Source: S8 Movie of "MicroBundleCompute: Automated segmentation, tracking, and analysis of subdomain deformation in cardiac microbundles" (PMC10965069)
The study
The authors present open-source software that tracks natural image texture in movies of beating engineered heart tissue, and test it on synthetic movies and on three types of experimental platform.

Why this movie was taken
It is Example 5 of the "Type 2" (FibroTUG) data. Human iPSC-derived cardiomyocytes were seeded on a soft, aligned electrospun dextran vinyl sulfone fibre matrix suspended between a pair of flexible PDMS cantilevers, and filmed contracting spontaneously at 37°C. The grey image is transmitted light without fluorescence (probably brightfield; one of the 24 examples in the whole dataset is phase contrast). Each coloured dot is a software-tracked marker point within the tissue mask; its colour gives absolute displacement in pixels (colour bar, 0 to about 12), measured from the first frame of the current beat, so the reference is reset at each beat. Single panel. Labels give frame and beat number (frame 78, beat 0 to frame 396, beat 4). Type 2 movies were acquired at about 65 frames per second; about 0.9 µm per original image pixel, calculated from the paper's values. No printed clock or scale bar.

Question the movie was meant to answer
How much does each part of the tissue move, and where and when, during the recorded beats?

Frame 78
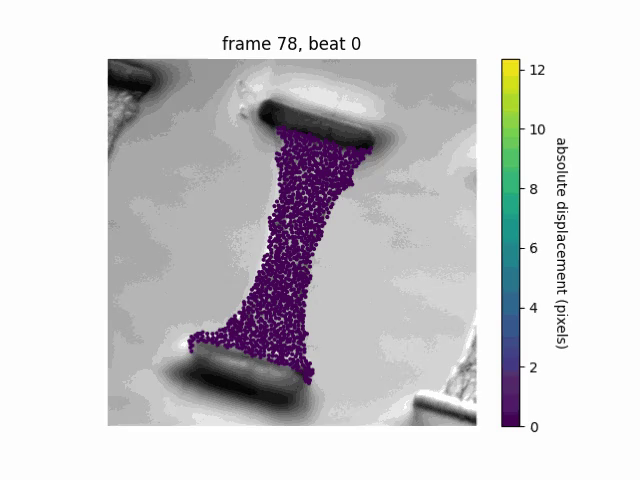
This is a microbundle of human iPSC-derived cardiomyocytes, grown along a soft fibre matrix and anchored at each end to a flexible PDMS cantilever. In such cells generally, a spontaneous action potential opens L-type calcium channels, the entering calcium triggers further release from the sarcoplasmic reticulum, and myosin pulls on actin until calcium is pumped away again. Gap junctions spread the excitation so that the cells contract nearly together, and the aligned fibres steer sarcomeres along the axis between the posts. The cantilevers act as springs: the tissue must bend them to shorten, and their recoil, with that of the matrix, helps re-lengthen it. The experiment asks how evenly that shortening is shared along the bundle, beat after beat.

The bundle is probably in diastole, between contractions. Every tracked point reads zero, but this frame is the reference for beat 0, so zero is set by definition and does not by itself prove rest. The tissue spans both posts without a visible break, with broad attachments and a narrow waist. Its inward-curving free edges suggest that resting cell tension, balanced by the posts and fibres, has drawn in the sides, although the matrix may have set part of this shape.

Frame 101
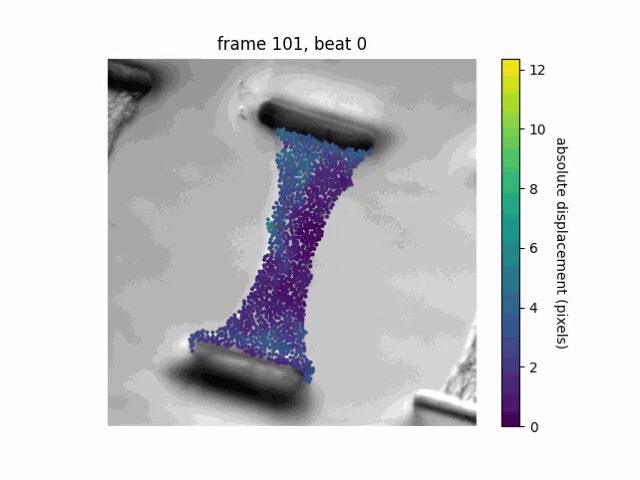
The cardiomyocytes have left diastole and begun a contraction. For about 0.3 s the whole bundle stayed close to zero displacement, which supports the earlier reading of rest. Then, within roughly 45 ms (frames 98 to 101), both ends and much of one flank moved. So abrupt an onset, at opposite ends within one short interval, fits excitation spreading rapidly through coupled cells and calcium switching on their myosin, though neither is imaged and the sampling is too coarse to locate a starting site.

Tissue at both cantilevers has moved about 2–4 pixels (roughly 2–3 µm), so the bundle is shortening and starting to load the posts. The posts of two neighbouring bundles, visible only at the corners of the field, are also starting to bend toward their own tissue, so all three are probably being excited almost together. The middle of the opposite flank has barely moved, but its cells may still be contracting, balanced between opposing pulls. The other flank reaches 4–5 pixels locally, so motion is lopsided, perhaps because cell density, fibre alignment or activation differs across the bundle.

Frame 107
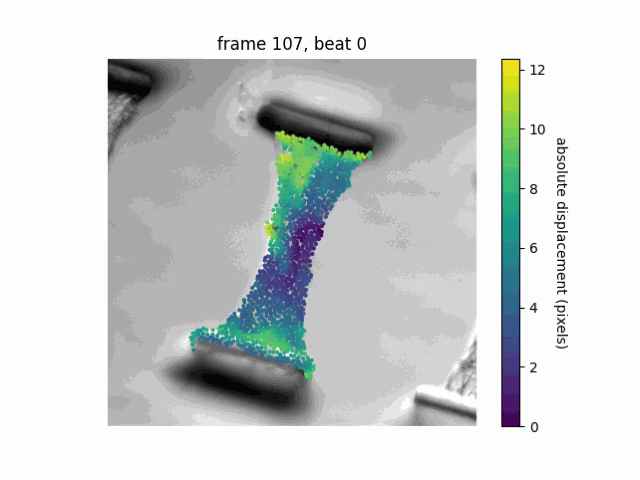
The cardiomyocytes are still in the fast shortening phase of the beat, so myosin force continues to exceed the rising load from the posts and fibres. Over about 90 ms, tissue at the upper cantilever climbs nearly steadily from about 3 to 9–10 pixels, roughly 60 µm/s, with the post visibly following; tissue beside the lower one reaches about 8. The ends have drawn together by some 15 µm, with no plateau yet. Calcium is probably still high enough to keep adding cross-bridges.

The still stretch has shrunk to a small patch on one flank of the waist, with displacement increasing toward both ends. This supports the earlier idea of a balance point between opposing pulls, although weaker cells there are not excluded. At the same level, the opposite flank travels about 6–8 pixels toward the lower post, and a small tuft on its free edge about 10–11, so the bundle shears as well as shortens. Its two sides are therefore probably unequal in cell force, stiffness or fibre alignment.

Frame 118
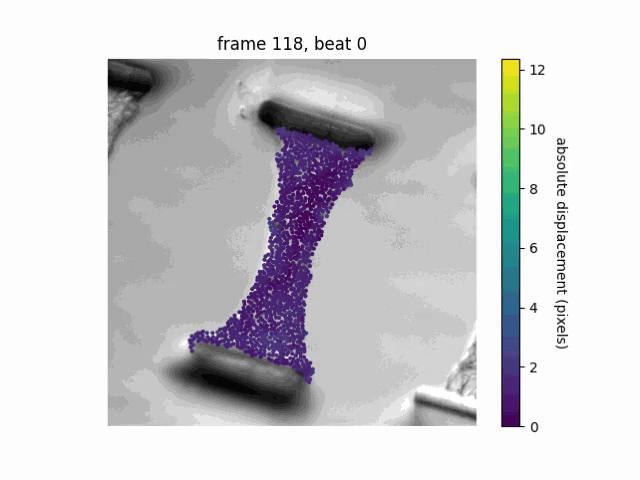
The cardiomyocytes pass peak shortening and relax. Shortening slows and levels off around frames 109 to 111, with tissue at the upper cantilever about 10–11 pixels from its start and tissue near the lower one about 8–9. There, the cells' force roughly balances the bent posts and stretched fibres. Within about 0.1 s, displacement at the upper end then falls through about 6 and 3 pixels to 1–2, and the posts swing back.

Re-lengthening peaks slightly above 100 µm/s, faster than the measured shortening. Calcium is probably being pumped back into the sarcoplasmic reticulum by SERCA and out of the cell by sodium–calcium exchange; as cross-bridges detach, the energy stored in the posts and matrix pulls the tissue out.

The two ends retreat nearly together, with no obvious travelling front, but the pattern does not fade evenly: the half of the bundle toward the lower post lags by about 25 ms, so displacement becomes flatter along the length. The neighbouring bundle nearest the lower post still holds its own post about two-thirds bent, so it relaxes later than this one. The last 1–2 pixels may reflect lingering cross-bridges or viscous recoil.

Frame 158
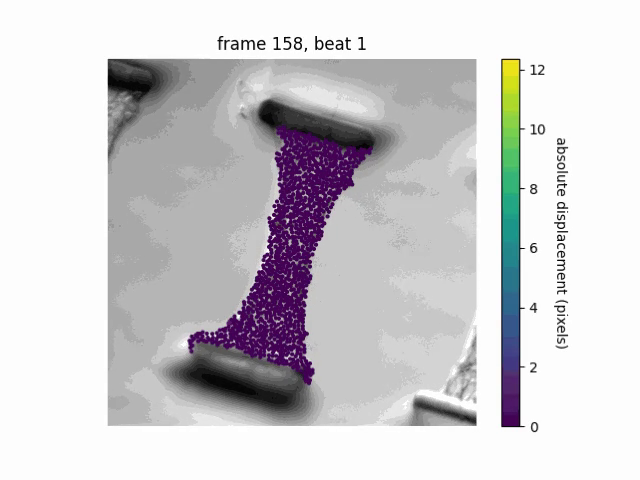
The bundle finishes relaxing and rests in diastole. The 1–2 pixels of shortening left at frame 118 are almost gone within about 0.1 s, and by frame 138 nearly every point, at both posts and across the waist, is within about a pixel of its beat 0 position. Because this return comes before the reference is reset for beat 1, it shows real recovery: the cells, matrix and attachments kept no visible slip or lasting stretch. The residue was therefore transient, as expected of late cross-bridge detachment or viscous recoil, which the movie cannot separate.

The movement lasted about 0.4 s, and the tissue then stays still for about half a second. At least 0.9 s has passed since the last onset, so this beat-to-beat interval is longer than that. Cytosolic calcium is probably low and the sarcoplasmic reticulum refilled. In iPSC-derived cardiomyocytes generally, weak inward-rectifier potassium current lets the resting membrane drift toward threshold; that drift may be under way here, unseen.

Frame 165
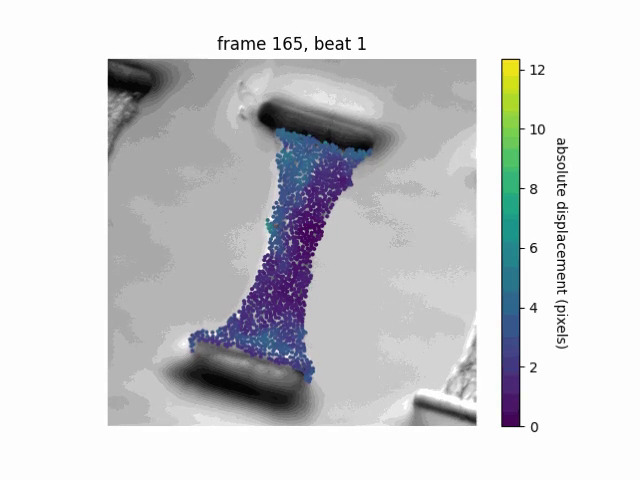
The cardiomyocytes fire a second spontaneous beat and start shortening the bundle again. They stay near zero until about frame 162, then within roughly 45 ms tissue at both posts moves about 3–4 pixels, up to some 70–80 µm/s near the upper post. This stage matches frame 101 of beat 0, so the interval is about 64 frames, close to 1 s or 60 beats per minute, probably set by whichever cells reach threshold first.

Those cells may not lie in this bundle: both neighbouring bundles start to bend their posts within about two frames of it, as they did in beat 0. Within the bundle, both ends and one flank begin moving in nearly the same frame. At the 9–11 cm/s measured in control iPSC-derived cardiomyocyte monolayers (PMC7844414), excitation would cross its roughly 0.4 mm in about 4 ms, under one frame, so the movie cannot show where it started.

The same flank leads, locally reaching 4–5 pixels, while the opposite side of the waist stays nearly still. That repeat favours a fixed cause, such as cell density, fibre alignment or stiffness, over chance variation in activation, though a stable activation route is not excluded.

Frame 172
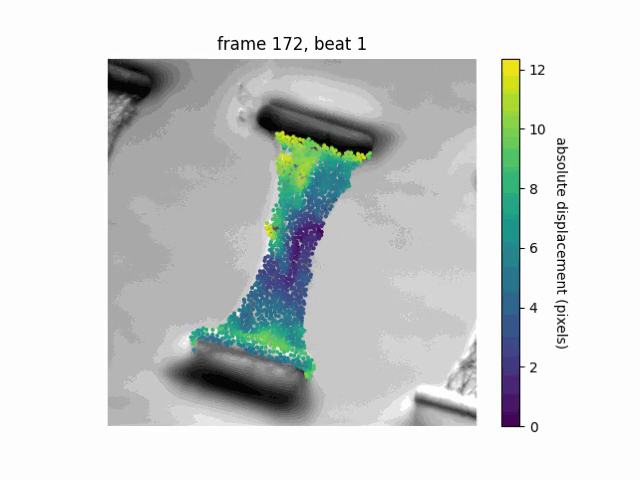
The cardiomyocytes carry beat 1 almost to peak shortening, with myosin still outpulling the posts. Over about 0.11 s, tissue at the upper post climbs from 3–4 to 10–11 pixels, averaging about 55–60 µm/s as in beat 0. Its gain per frame eases late in the climb, as expected when the bent posts and stretched fibres resist more and shortening muscle yields less force. Beat 0 was near its own peak at the equivalent moment, so calcium release and force are probably similar, though neither is measured.

Steep changes in displacement show where tissue deforms. The upper part of the leading flank moves almost as a block and is largely carried along by cells just below the waist tuft, where the authors' strain analysis of the same recording shows up to about 11% shortening. On the other flank, displacement halves just below the upper post, and the same analysis shows about 6% shortening between there and the waist. Near the lower post, tissue moves 8–9 pixels and the corners of the attachment about 8–9, but the middle of its outer edge only about 5. A compliant attachment may stretch there, but the post's own edge follows by about 6 pixels, so its image probably biases the tracking.

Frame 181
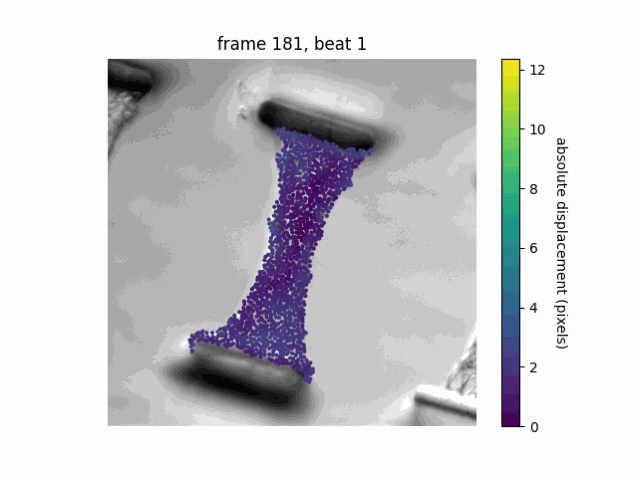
The cardiomyocytes hold beat 1 at peak shortening for about 45 ms (frames 172 to 175), then relax. Tissue at the upper post slips by only about a pixel by frame 176, then falls from roughly 10 to 6 to 3 pixels in two steps of 30 ms each, near 100 µm/s, and slows toward 2 pixels as the posts straighten. This slow-then-fast pattern fits cardiac relaxation generally: falling calcium first thins out the attached cross-bridges, then lengthening sarcomeres help detach the rest and thin filaments switch off cooperatively. The later slowing is expected as the recoil force runs down.

Both ends retreat together, and tissue below the upper post on the less mobile flank stays near half the post-side displacement. The lopsidedness thus probably reflects fixed mechanics more than regions relaxing at different times. Peak size and timing closely repeat beat 0, so calcium handling probably recovered between beats, although calcium itself is not imaged.

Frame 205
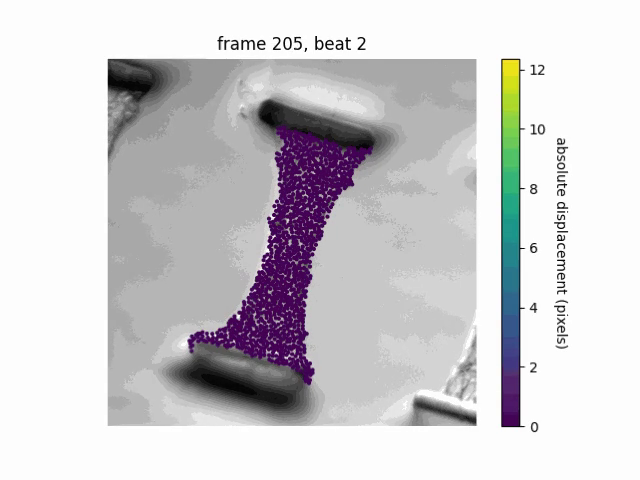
The cardiomyocytes complete relaxation and the bundle settles into diastole again. The roughly 2 pixels of shortening left at frame 181 fall to about 1 pixel within 30 ms and to almost nothing by frame 189, so the tail fades smoothly at both posts and along the waist. This decelerating approach, with no visible rebound, fits weakening post recoil damped by the tissue and its surrounding fluid, probably while the last cross-bridges detach.

The cells had already returned to their beat 1 rest position by frame 201, before the reference was reset, so this recovery is real even though zero in the current frame is not independent evidence. Movement again lasted about 0.4 s, as in beat 0.

No part of the bundle twitches during the following quarter second. That argues against aftercontractions, which spontaneous calcium release from an overloaded sarcoplasmic reticulum can cause, though small calcium sparks would go unseen here.

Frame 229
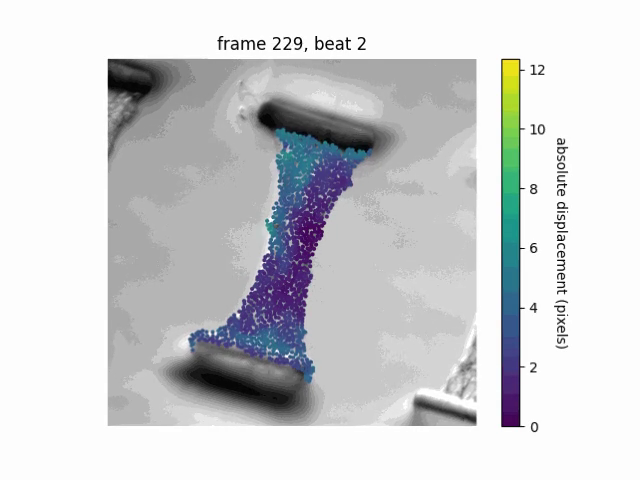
The cardiomyocytes fire a third spontaneous beat after a quiet diastole of about 0.55 s. The tissue shows no visible slow creep through frame 225, then within about 60 ms shortens by 4–5 pixels at the upper post and 3–4 near the lower one.

Counting 64 frames from the matching stage of each earlier beat lands on the onset again, with the upper end slightly further along each time. At about one pixel per frame, that puts the interval at 63–64 frames, so the rhythm varies by no more than a frame or two. The neighbouring bundles keep the same rhythm, one starting with this bundle and the other about 30 ms later, so one shared drive probably sets the pace, perhaps through a bridge of cells or fibres, or by pulling through the device. In these cells generally, funny current and calcium-driven sodium–calcium exchange help bring the membrane to threshold. Three beats cannot exclude slower drift.

The same flank leads and the opposite waist stays still. Tissue just inside the lower post already outruns its outer edge, consistent with a compliant attachment stretching from the start of loading, though tracking bias there remains possible.

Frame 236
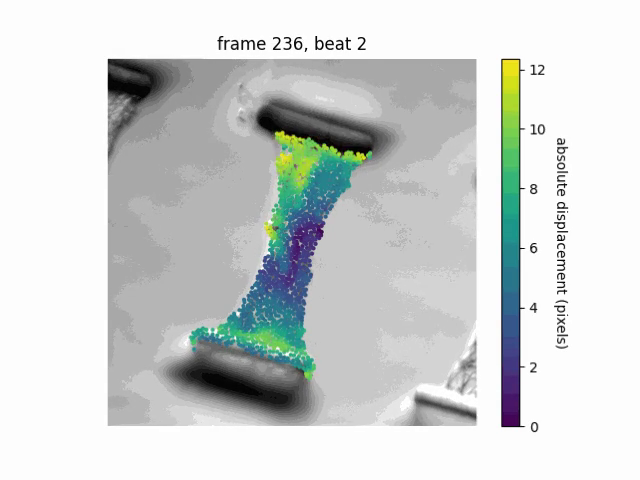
The cardiomyocytes take beat 2 nearly to peak shortening. Over about 0.11 s, tissue at the upper post climbs from 4–5 to 10–11 pixels, slowing from about one pixel per frame to roughly half, as load rises and probably fewer new cross-bridges form. Near the lower post it reaches about 9. The equivalent frame of beat 1 looks almost the same, so the contraction repeats closely in size and timing.

The regions do not rise in proportion. The leading flank roughly doubles, while the opposite flank below the upper post and the lower half of the bundle, which started at 1–2 pixels, about triple to 4–6. Those cells may develop force slightly later, or compliant tissue may be taking up slack first; fixed mechanics alone may therefore not explain the lopsidedness.

The still patch narrows to a slanting strip between tissue drawn toward opposite posts, so it more likely marks where motion cancels along a shear line than a group of inactive cells.

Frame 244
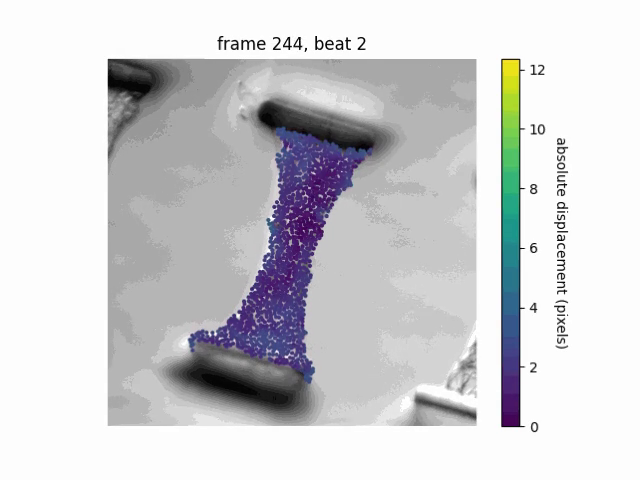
The cardiomyocytes reach peak shortening for the third time and then relax. The upper-post tissue holds at 10–11 pixels through frame 237 and slips by about a pixel by 239. It then falls from about 10 to 2–3 pixels in roughly 75 ms, averaging 85–90 µm/s. This repeats the earlier slow-then-fast course, so crossbridge loss and post recoil probably follow the same sequence each beat.

The way down helps sort out the uneven rise. The less mobile flank below the upper post moved about 20 ms late going up, yet it falls nearly in step with its neighbours. Its share of the upper-end motion was about two-fifths early in the rise but stays near 60% on the way down, so it does not simply retrace its path. A fixed activation delay should make it relax late too, and slack that follows load alone should give the same share both ways; slower-building force or viscous drag during loading fits better. The half toward the lower post lags in retreat by about 25 ms. Its cells may contract and relax a little later, or its matrix may recoil more slowly.

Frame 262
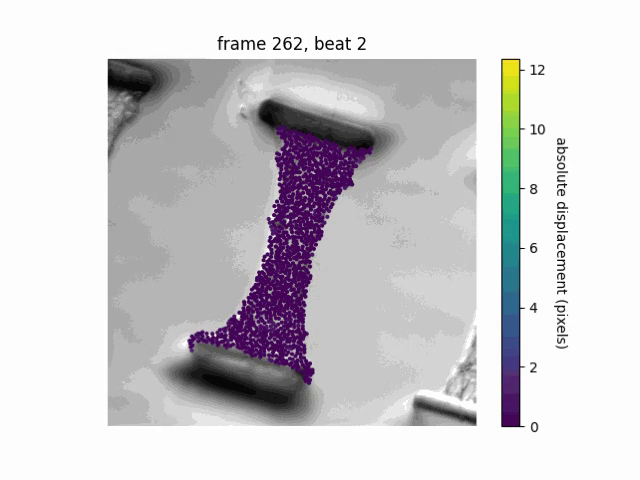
The cardiomyocytes finish relaxing from beat 2, and the bundle returns to diastole. The 2–3 pixels of shortening left at both posts fall to about 1 within roughly 45 ms and to nearly nothing by frames 250 to 253, after which no region twitches for about 0.15 s. Movement again lasts about 0.4 s, so the cells probably clear calcium and detach cross-bridges at much the same pace each beat.

The lower post's slight lag has all but vanished by frame 247, when displacement is low and nearly even along the bundle. Its attachment therefore does not creep back slowly, though a delay of a frame or two remains possible.

Because the reference has not yet been reset, this is a third real recovery, but a subpixel slip per beat could still go unseen. L-type channels are probably recovering from inactivation and the sarcoplasmic reticulum refilling, which would prepare the cells for another beat of similar size.

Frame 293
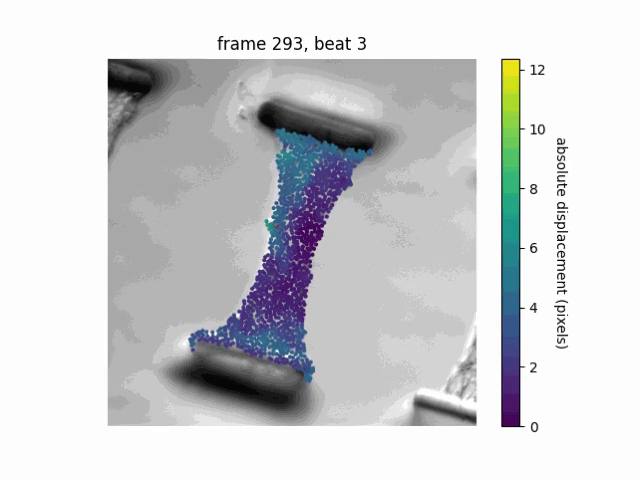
The cardiomyocytes fire a fourth spontaneous beat after about half a second of quiet diastole. No region creeps or twitches through frame 288. Within the next 75 ms or so, tissue at the upper post moves about 4–5 pixels and tissue near the lower one about 3–4, as calcium probably switches on myosin again.

This onset comes 64 frames after the matching stage of beat 2, but the upper end is no further along than it was then. The small advance seen from beat to beat has not continued, which argues against a steadily quickening rhythm. Three intervals now agree to within about a frame (15 ms). The neighbouring bundles show the same slightly longer interval this time, so the three share even the small beat-to-beat variation, as expected if one source drives them.

The leading flank, the still strip at the waist and the late-moving tissue below the upper post all reappear. On that less mobile flank, displacement is only about 2 pixels, again compatible with force that builds more slowly there, or with drag or slack taken up early in loading.

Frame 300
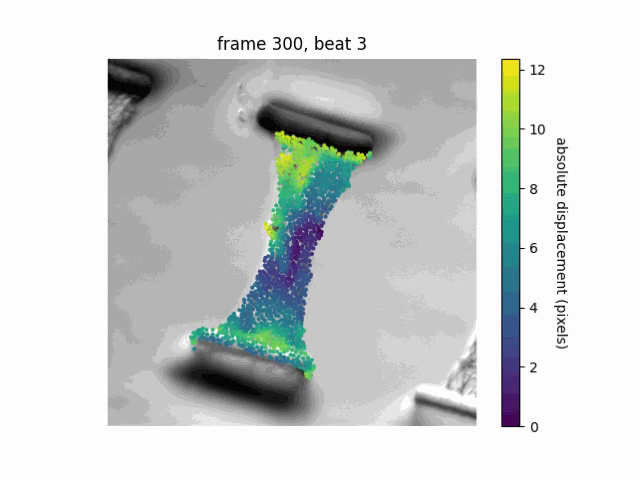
The cardiomyocytes carry beat 3 close to peak shortening, and the bundle is still loading its posts. Tissue at the upper post gains about 4 pixels by frame 296 (roughly 75 µm/s), then only about 2 more by frame 300, ending at 10–11. Tissue near the lower post reaches 8–9. This slowing again fits rising post and fibre load, probably with fewer new cross-bridges forming.

The two ends have together drawn in by nearly 20 pixels, about 4% of the bundle's length if most of that motion is axial. Spread evenly, this would shorten a 1.8 µm sarcomere by less than 0.1 µm, so much of the cells' effort probably goes into tension rather than shortening.

The less mobile flank below the upper post again roughly triples, to 5–6 pixels, while the still patch narrows to a slanting strip. This repeat of beat 2 makes a random delay in activation unlikely, and favours a fixed difference in force, slack or stiffness.

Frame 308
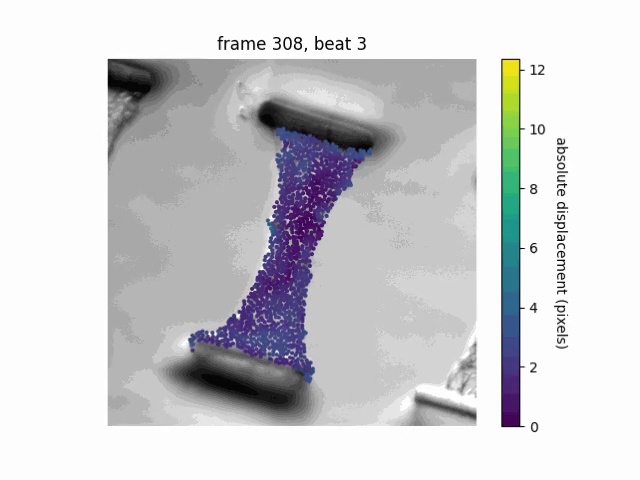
The cardiomyocytes pass peak shortening a fourth time and relax. Tissue at the upper post holds near 10–11 pixels through frame 301 and slips about a pixel by 303. It then falls through 6–7 at frame 305 to 2–3 by 308, roughly 80–90 µm/s, probably as calcium is cleared, cross-bridges detach and the bent posts pull the cells longer.

Each stage comes 64 frames after its match in beat 2, and the peak is nearly the same. The bundle therefore shows no sign of mechanical alternans, the strong-weak pattern that incomplete calcium recycling can cause in heart muscle, although four beats is a short test.

The lower post again retreats slightly late, matching the upper by about frame 305, so that lag is reproducible. The less mobile flank is again near 1 pixel while the adjoining post edge still holds 2–3. The remaining local shortening there may reflect the last attached cross-bridges or a compliant attachment.

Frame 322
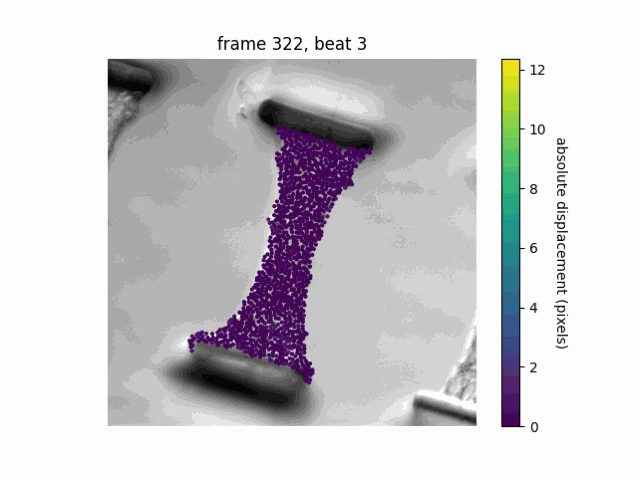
The cardiomyocytes complete relaxation from beat 3 and the bundle enters diastole a fourth time. The 2–3 pixels of shortening left at both posts drop to about 1 by frame 310, below about 1 by 313 and almost nothing by 315 to 317. Displacement roughly halves every 25–40 ms, as expected if recoil weakens while the last cross-bridges detach against viscous drag; the movie cannot say which sets the pace.

The extra shortening between the upper post edge and the less mobile flank fades by frame 313, along with the rest. The attachment there therefore does not creep back slowly, so whatever held it was as short-lived as the twitch itself.

This return precedes any reset of the reference, so it is real, but it only shows that the cells drop their beat-generated force. Any steady resting tension, which may help keep the free edges curved inward, would read as zero here. No region moves again through frame 322.

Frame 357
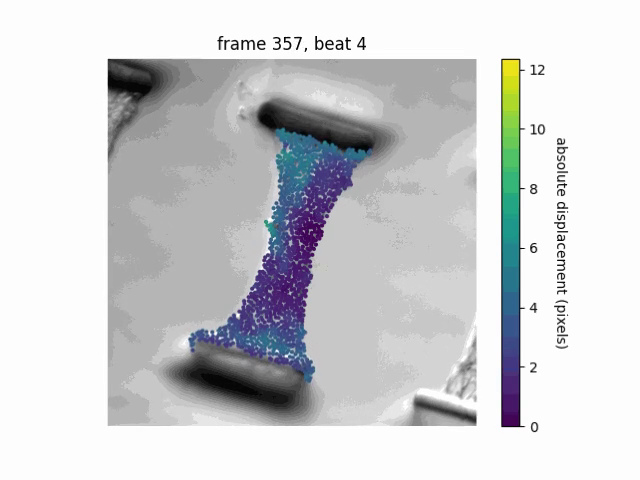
The cardiomyocytes fire a fifth spontaneous beat after another half second of quiet diastole. No region twitches or creeps through frame 351. Within the next 90 ms, tissue at the upper post moves about 4–5 pixels and tissue just inside the lower one about 3–4, probably as calcium again switches on myosin.

This onset falls 64 frames after beat 3's, at nearly the same displacement. Compared with the matching stage of beat 0, 256 frames ago, the upper end is only about 1 pixel further along, a lead of roughly one frame. The mean interval is therefore about 63.8 frames, or 61 beats per minute, with no sign of progressive slowing.

Early shortening is concentrated near both posts: displacement drops to 1–2 pixels a short way inward from the lower post, and from about 4 to 2 below the upper one on the less mobile flank. Tissue there may be more compliant, or its cells may pull more strongly; displacement alone cannot separate these.

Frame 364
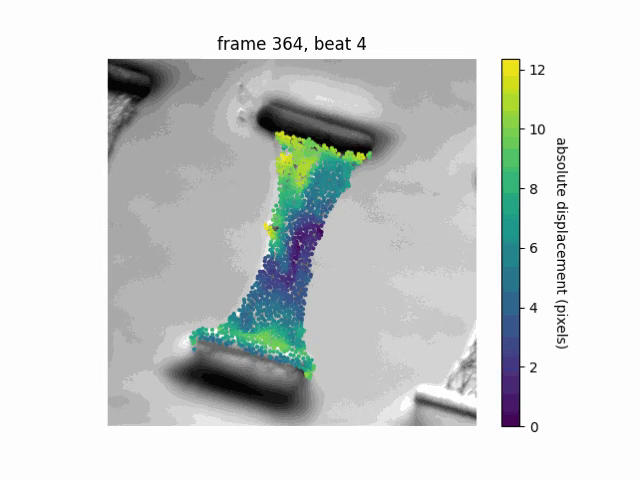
The cardiomyocytes bring beat 4 almost to peak shortening. Tissue at the upper post gains about a pixel per frame through frame 362 (roughly 60 µm/s), then slows to about half that and ends near 10–11 pixels, while tissue just inside the lower post reaches about 9. Myosin is still outpulling the posts, but the margin is shrinking as their load rises.

This closely repeats beat 3 at the same stage, 64 frames earlier. Over five beats the peak shows neither a clear staircase rise nor fatigue, so calcium release and ATP supply are probably steady, though neither is measured.

The less mobile flank again roughly triples, to 5–6 pixels, and the still strip again narrows and slants. At the waist, the small tuft on the leading free edge reaches 11–12 pixels while adjoining tissue reaches only 7–9. The tuft is perhaps a loosely held cell cluster that swings or tracks poorly, so it probably overstates how far the flank itself moves.

